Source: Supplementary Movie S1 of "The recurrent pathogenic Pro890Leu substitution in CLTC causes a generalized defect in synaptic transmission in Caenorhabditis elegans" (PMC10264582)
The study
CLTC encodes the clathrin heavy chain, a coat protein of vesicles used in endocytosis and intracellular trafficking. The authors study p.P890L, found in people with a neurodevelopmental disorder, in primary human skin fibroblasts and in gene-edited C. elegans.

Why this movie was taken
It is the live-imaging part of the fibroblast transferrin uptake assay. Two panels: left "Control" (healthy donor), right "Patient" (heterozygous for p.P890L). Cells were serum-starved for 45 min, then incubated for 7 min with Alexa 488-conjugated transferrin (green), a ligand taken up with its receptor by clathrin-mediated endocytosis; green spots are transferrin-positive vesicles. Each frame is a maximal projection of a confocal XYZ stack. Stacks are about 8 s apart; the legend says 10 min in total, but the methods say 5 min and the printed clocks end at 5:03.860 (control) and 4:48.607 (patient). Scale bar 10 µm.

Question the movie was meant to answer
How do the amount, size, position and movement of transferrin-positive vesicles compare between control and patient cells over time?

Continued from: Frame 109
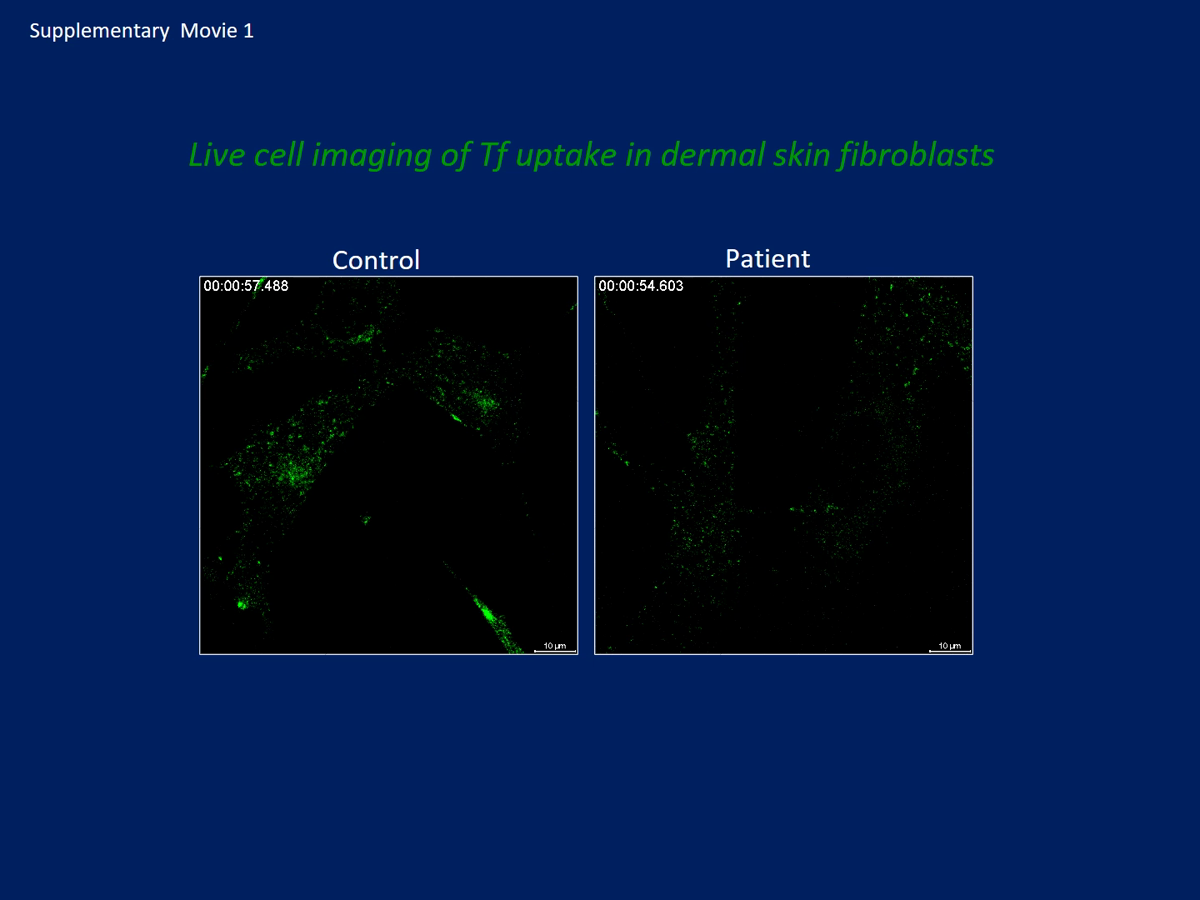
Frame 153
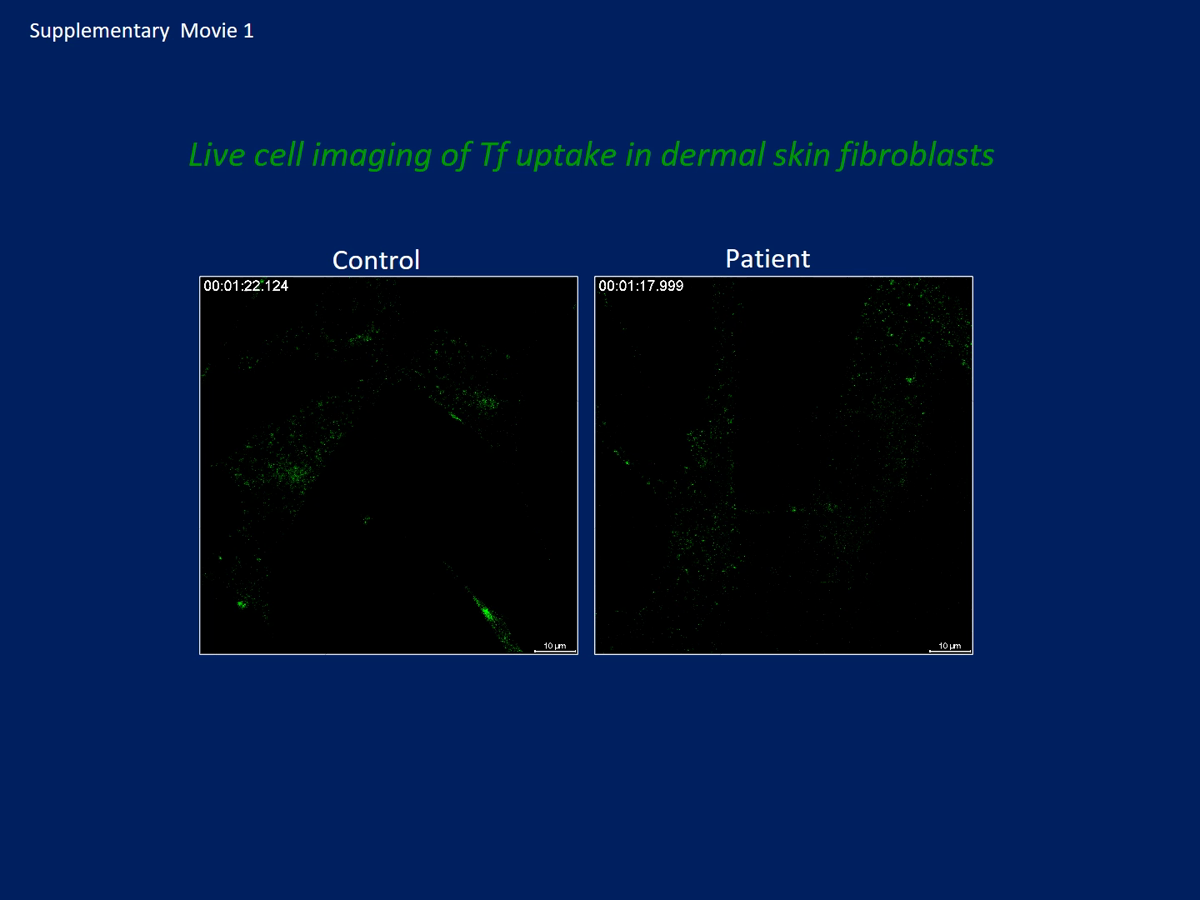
Two transferrin structures in the patient cell come together. Below the upper cell's densest region they had stayed 3-5 µm apart, sometimes joined by a faint line, until the last described stack; at 1:02 on the patient clock they lie within about 1 µm of each other, and they then stay as one compact, sometimes double spot. A tubular endosome shortening, or two endosomes meeting on a track and docking or fusing, would both fit; homotypic fusion is common among early endosomes (PMC7194439), but touching and fusing cannot be told apart here. At least some patient carriers therefore still move several micrometres.

The control cells have probably not lost their transferrin, although its signal falls sharply in the last 8 s after staying fairly steady. Three cell bodies, the loaded process and the isolated spot with no visible cell around it all weaken together. Receptor recycling would not synchronise them, and bleaching should fade them gradually, so a drop in detection is likelier. The juxtanuclear clusters remain in place past 80 s, but the accumulation along the right-hand cell's lower edge has now slid about 1.7 µm toward the narrow end of that cell.

Patient cells do not share the drop: their puncta dim slightly and partly recover, without a compact cluster. The row beside the middle patient cell holds its line despite its breaks, which fits carriers confined to a thin process. The narrower brightness gap between samples is not evidence that patient uptake is catching up.

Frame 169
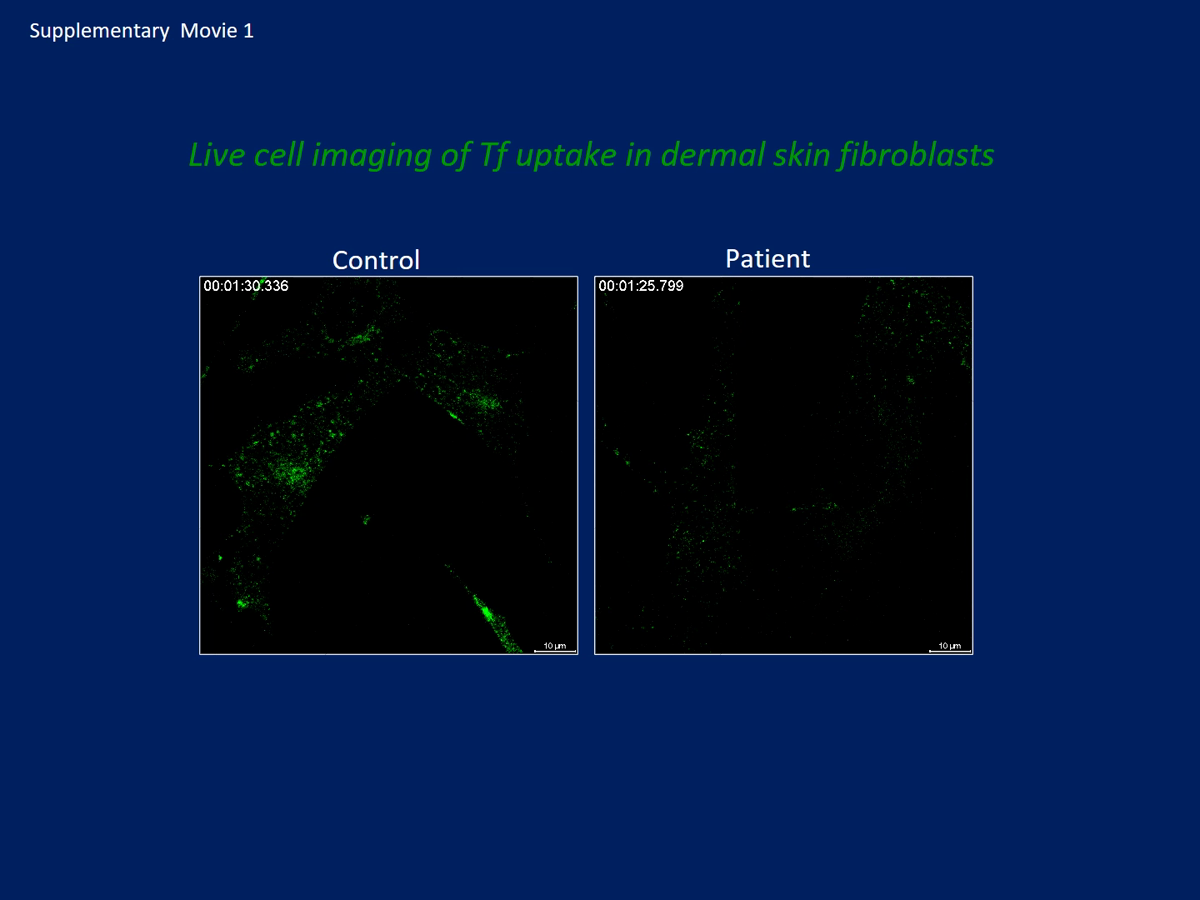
The control cells still hold the transferrin that seemed to vanish in the last interval: carriers reappear within 8 s across all three cell bodies, the loaded process and the isolated spot, too quickly and widely for new endocytosis. The recovery supports a detection drop over real release or bleaching. The juxtanuclear clusters return in the same places, and puncta again outline the upper cell's probable nucleus.

In the left-hand control cell, larger puncta stand out between the cluster and the upper edge. They are probably early or sorting endosomes, which in other cells grow by fusing with incoming vesicles, but brightness can exaggerate their size, so growth over this interval cannot be claimed.

Patient cells dim as the control cells brighten, further evidence against one shared cause. Their larger puncta persist in the upper cell, the middle row and the far-left process, without a central cluster. The wider brightness gap therefore does not mean that patient uptake has fallen.

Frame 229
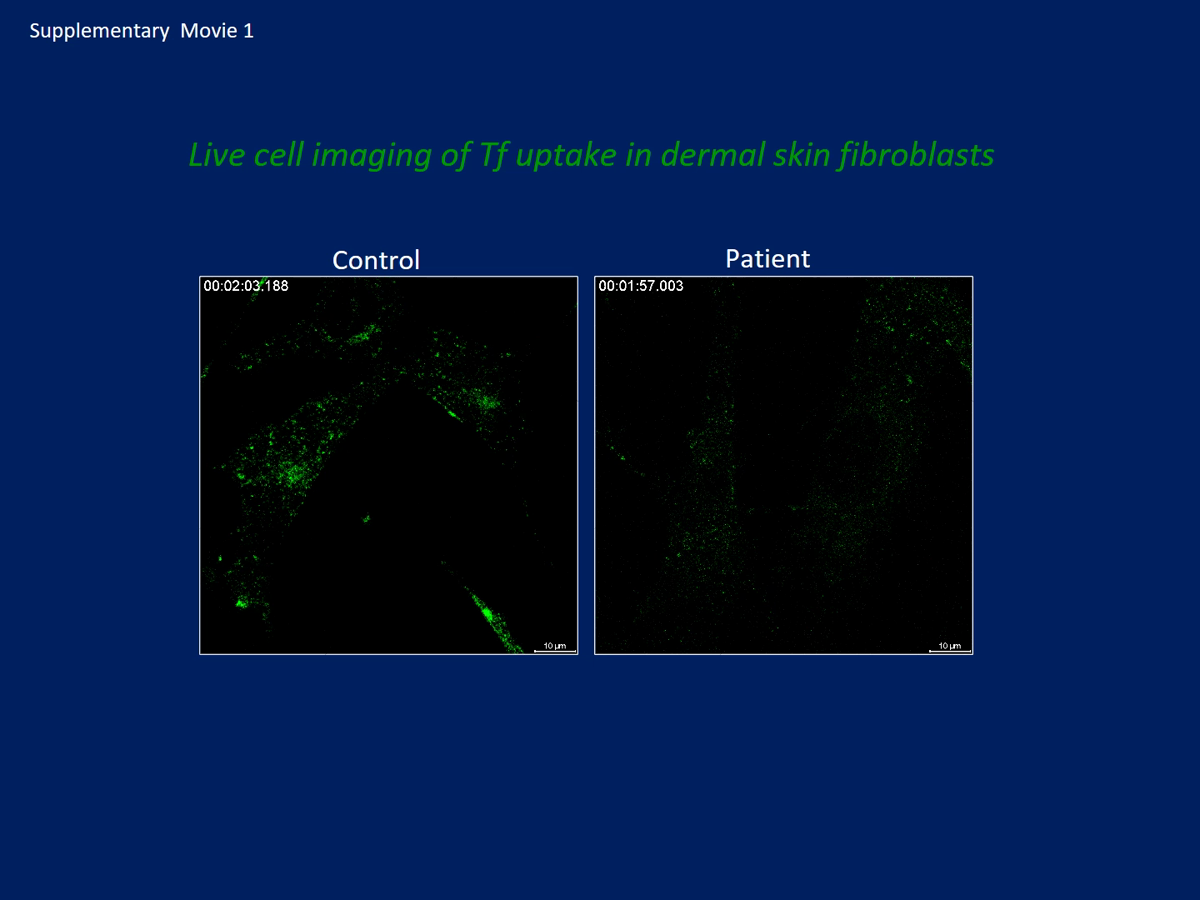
Neither fibroblast sample shows net transferrin uptake or inward delivery over these 30 s or so. Control cells keep their juxtanuclear clusters for a second minute, while some of the smaller carriers between them rearrange, as expected of long-lived compartments that exchange cargo. The accumulation on the right-hand cell's lower edge has slid about half a micrometre more, to some 2.7 µm from its starting point, and is slowing.

In the last 8 s, fine puncta fill out the broad patient cells, too quickly for endocytosis. Yet the row beside the middle cell fades as they brighten, so overall brightness cannot explain all its changes, as I first suggested. Its carriers may have dispersed, or the optical stack may have shifted: a faint haze also spreads over the probable nucleus, as if out-of-focus signal had been collected, perhaps including receptors in surface pits.

Even with more cargo visible, patient cells show no compact cluster, only the loose band and patch around the broad cell's probable nucleus. At least 9 min have passed since transferrin was added, within the usual window for juxtanuclear delivery, so a brief delay alone is a less comfortable explanation; low cargo or altered positioning remains possible.

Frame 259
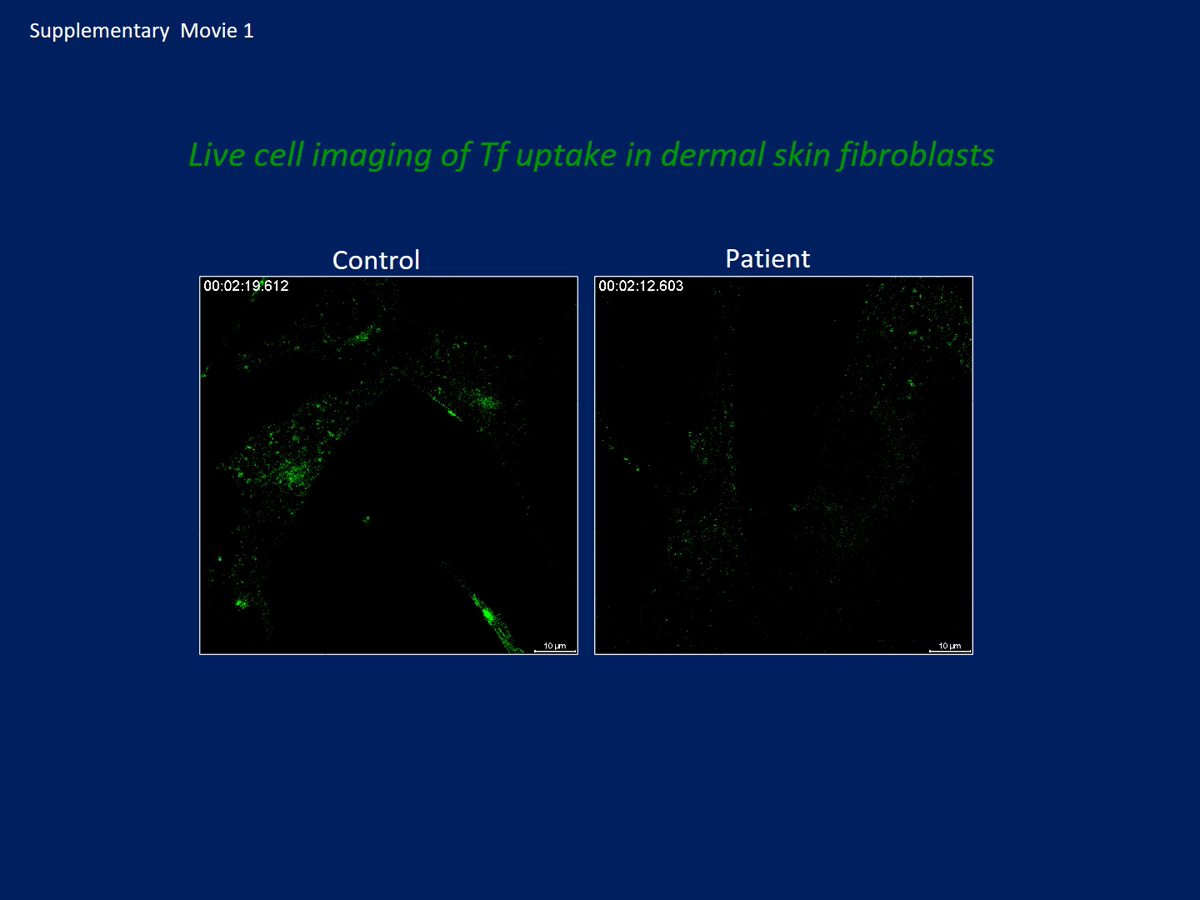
Some larger patient endosomes appear to be held nearly in place. The bright double spot below the upper patient cell's densest region has stayed within about 1 µm for more than a minute since its two parts came together. In the far-left process, one bright punctum keeps its place, while a second, about 4 µm nearer the middle cell, strengthens about threefold over three stacks at a fixed position. It could be an endosome gathering cargo, by fusion or by arrival of other carriers, or one coming into focus. Tethering or pauses between microtubule runs could hold these spots, but control cells have stationary accumulations too, so this does not show slowed transport in patient cells.

Fine patient puncta thin out while these larger ones stand out, again too quickly for recycling or fusion to explain with confidence. That reverses the previous brightening, which is better read as a detection or focus change than as cargo entry.

Control cells also lose some faint carriers, mainly in the upper and right-hand cells, yet keep their juxtanuclear clusters. The lower-edge accumulation has come to rest nearly 3 µm from where it started. Patient cells still form no comparable cluster, so the difference in endosomal distribution holds.

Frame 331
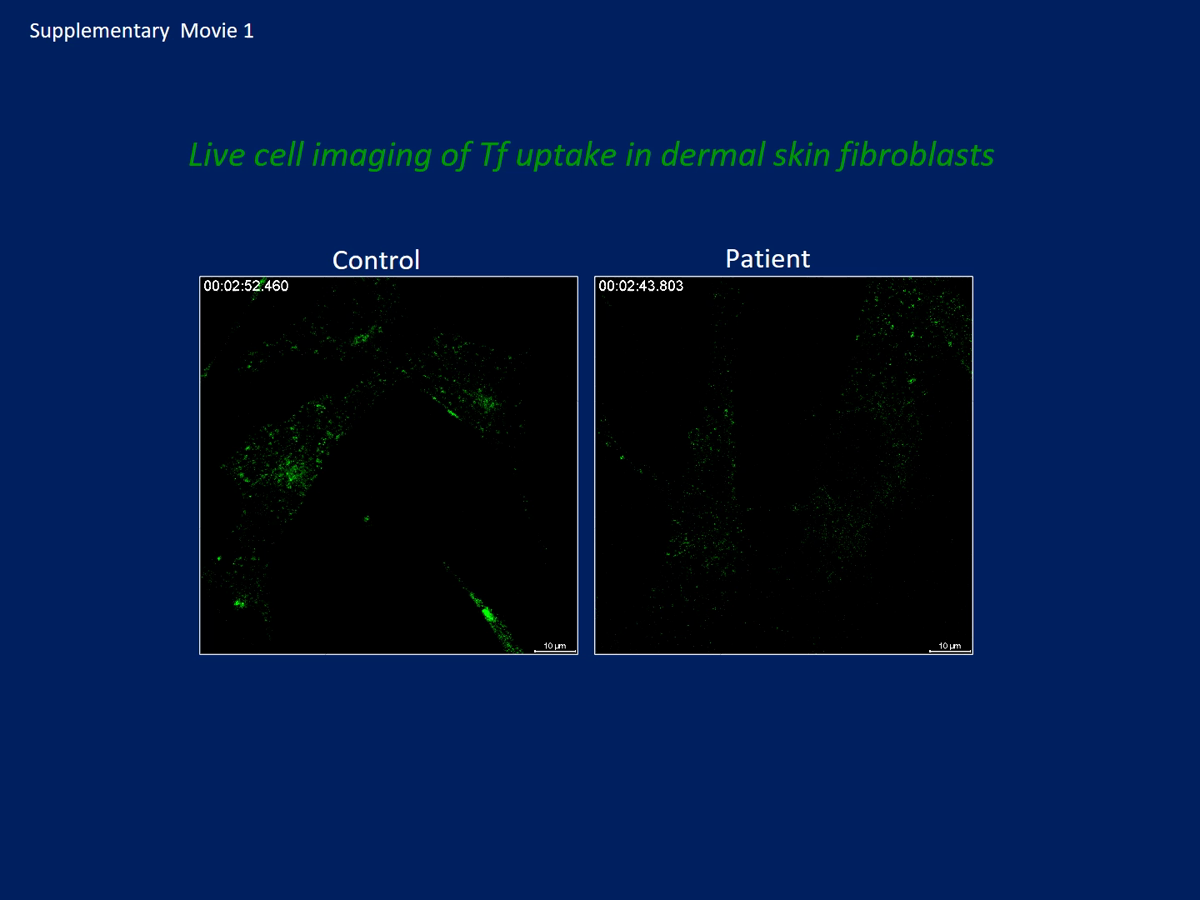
Patient fibroblasts hold several endosomes nearly in place. The bright spot below the upper patient cell's densest region stays put for another 31 s, consistent with tethering or a long pause. In the far-left process, both prominent puncta persist: the one nearer the middle cell, bright at first, falls to about half its brightness, while the one farther out stays bright. They also creep apart, from about 4 to nearly 6 µm, the outer one moving about 1 µm away from the cell. At roughly 0.04 µm/s this is far slower than a microtubule motor run, so small steps with long pauses, or movement of the process itself, would fit better. It does not show whether longer runs occur between stacks.

Control cells keep their juxtanuclear clusters, and the lower-edge accumulation stays at its new resting place. Scattered carriers, especially in the left-hand cell, look sparser in the last stack, too abruptly to call recycling. Patient cells still show no comparable cluster.

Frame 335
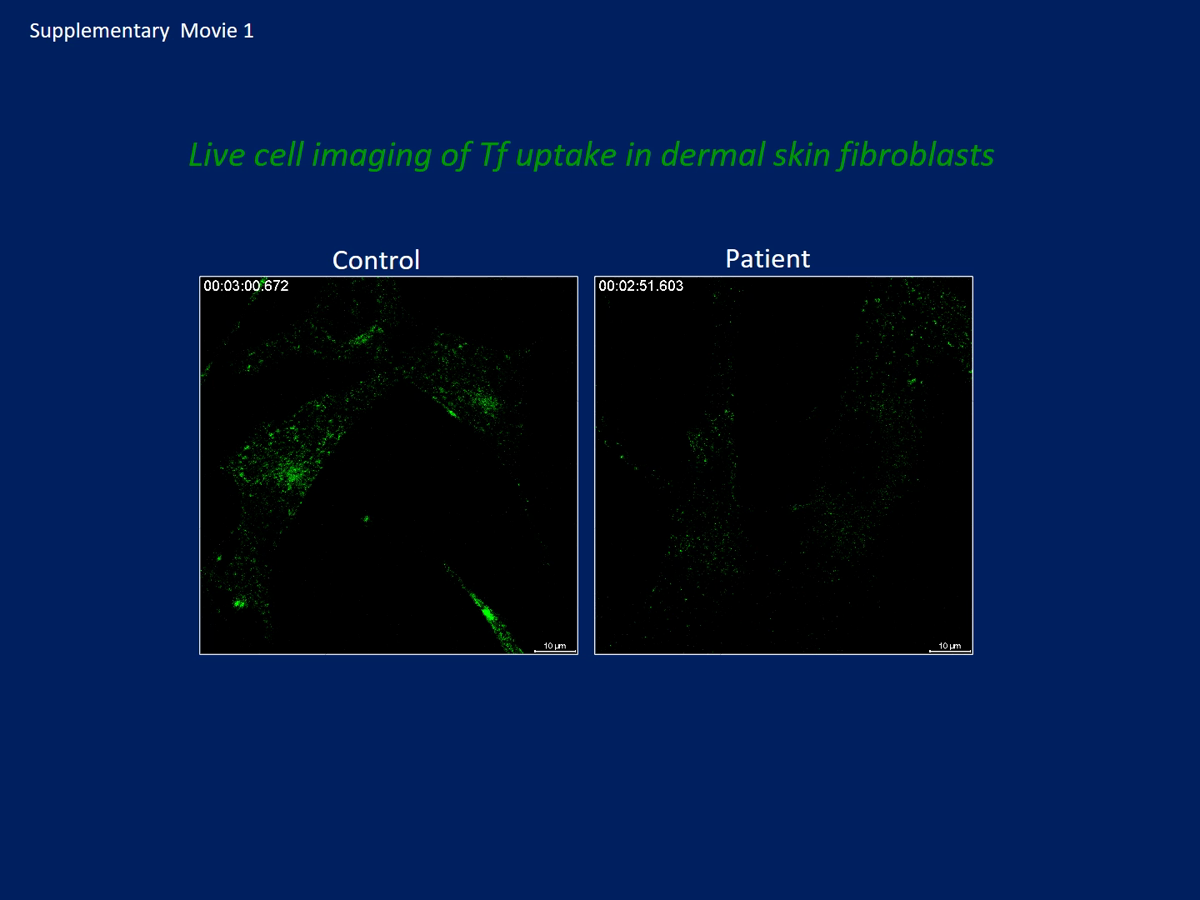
The control cells still hold the carriers that seemed to thin out in the last stack. Fine puncta return within 8 s throughout the left- and right-hand cells and along the loaded process, and the isolated spot brightens too. Such a broad return is too quick for endocytosis, so detection probably recovered. The juxtanuclear clusters have stayed within about 1 µm of their starting places for three minutes. The lower-edge accumulation, which slid almost 3 µm in the first two minutes, has now rested for about one. Sparse puncta also trace a line running down from the right-hand cell, probably carriers confined to its thin margin or a narrow process.

In the patient's far-left process, the two prominent puncta keep their places and their unequal brightness, as paused or tethered endosomes would. The bright spot below the upper patient cell's densest region also holds. Patient cells still show no compact cluster.

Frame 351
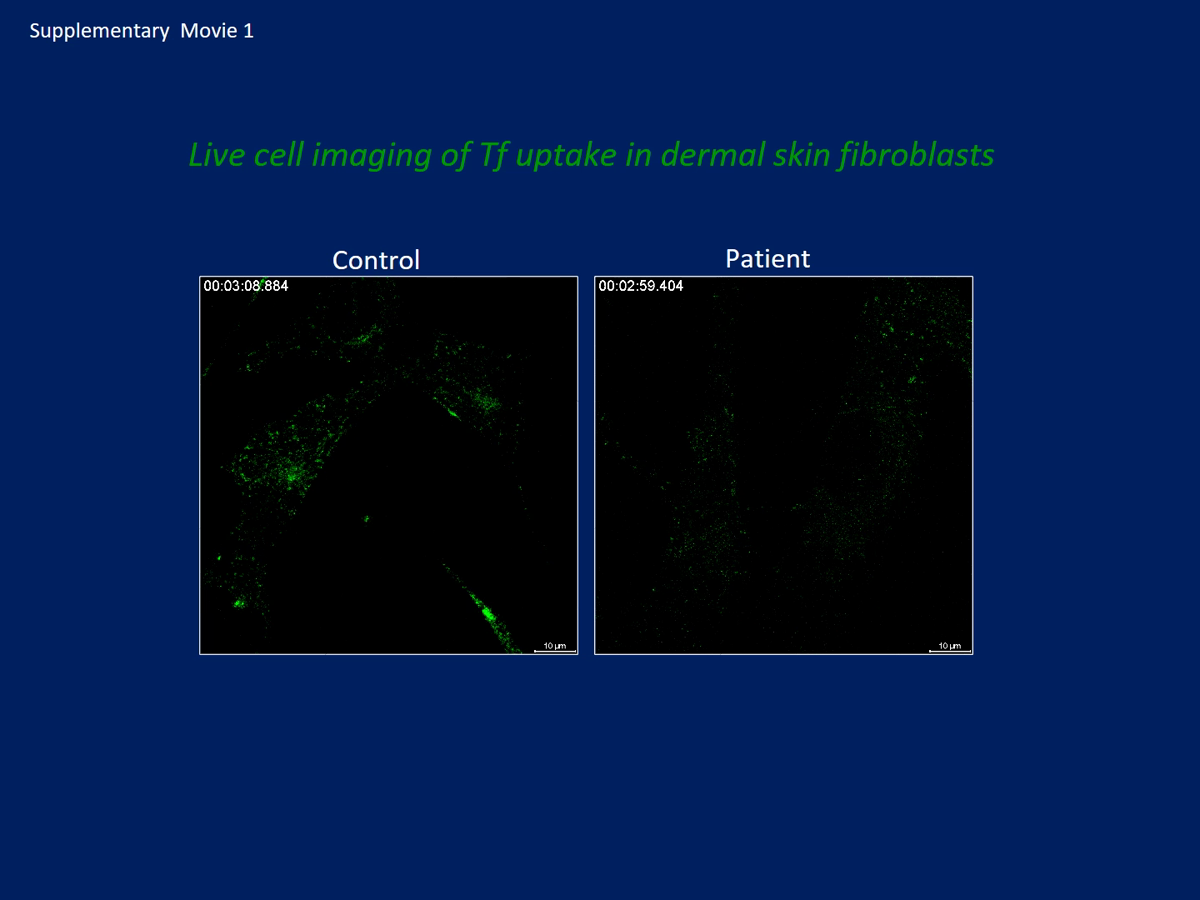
Control cells probably keep most of their transferrin cargo while many fainter carriers drop out together. The signal falls within 8 s across all three cell bodies, the loaded process and the isolated spot, repeating the earlier detection swings. The juxtanuclear clusters and lower-edge accumulation hold their places, so there is no sign that the recycling compartment is dispersing.

In the patient's far-left process, both prominent puncta dim but still seem present at their earlier positions, with the outer one losing more. Endosomes there gain and lose prominence without travelling.

In the broad patient cell on the right, fine puncta still border the signal-poor oval, probably its nucleus, as they have from the start. They form a band along one side and a patch below it, possibly a diffuse juxtanuclear population, but no compact cluster like those in control cells. A maximal projection cannot separate this from puncta spread through a thicker region.

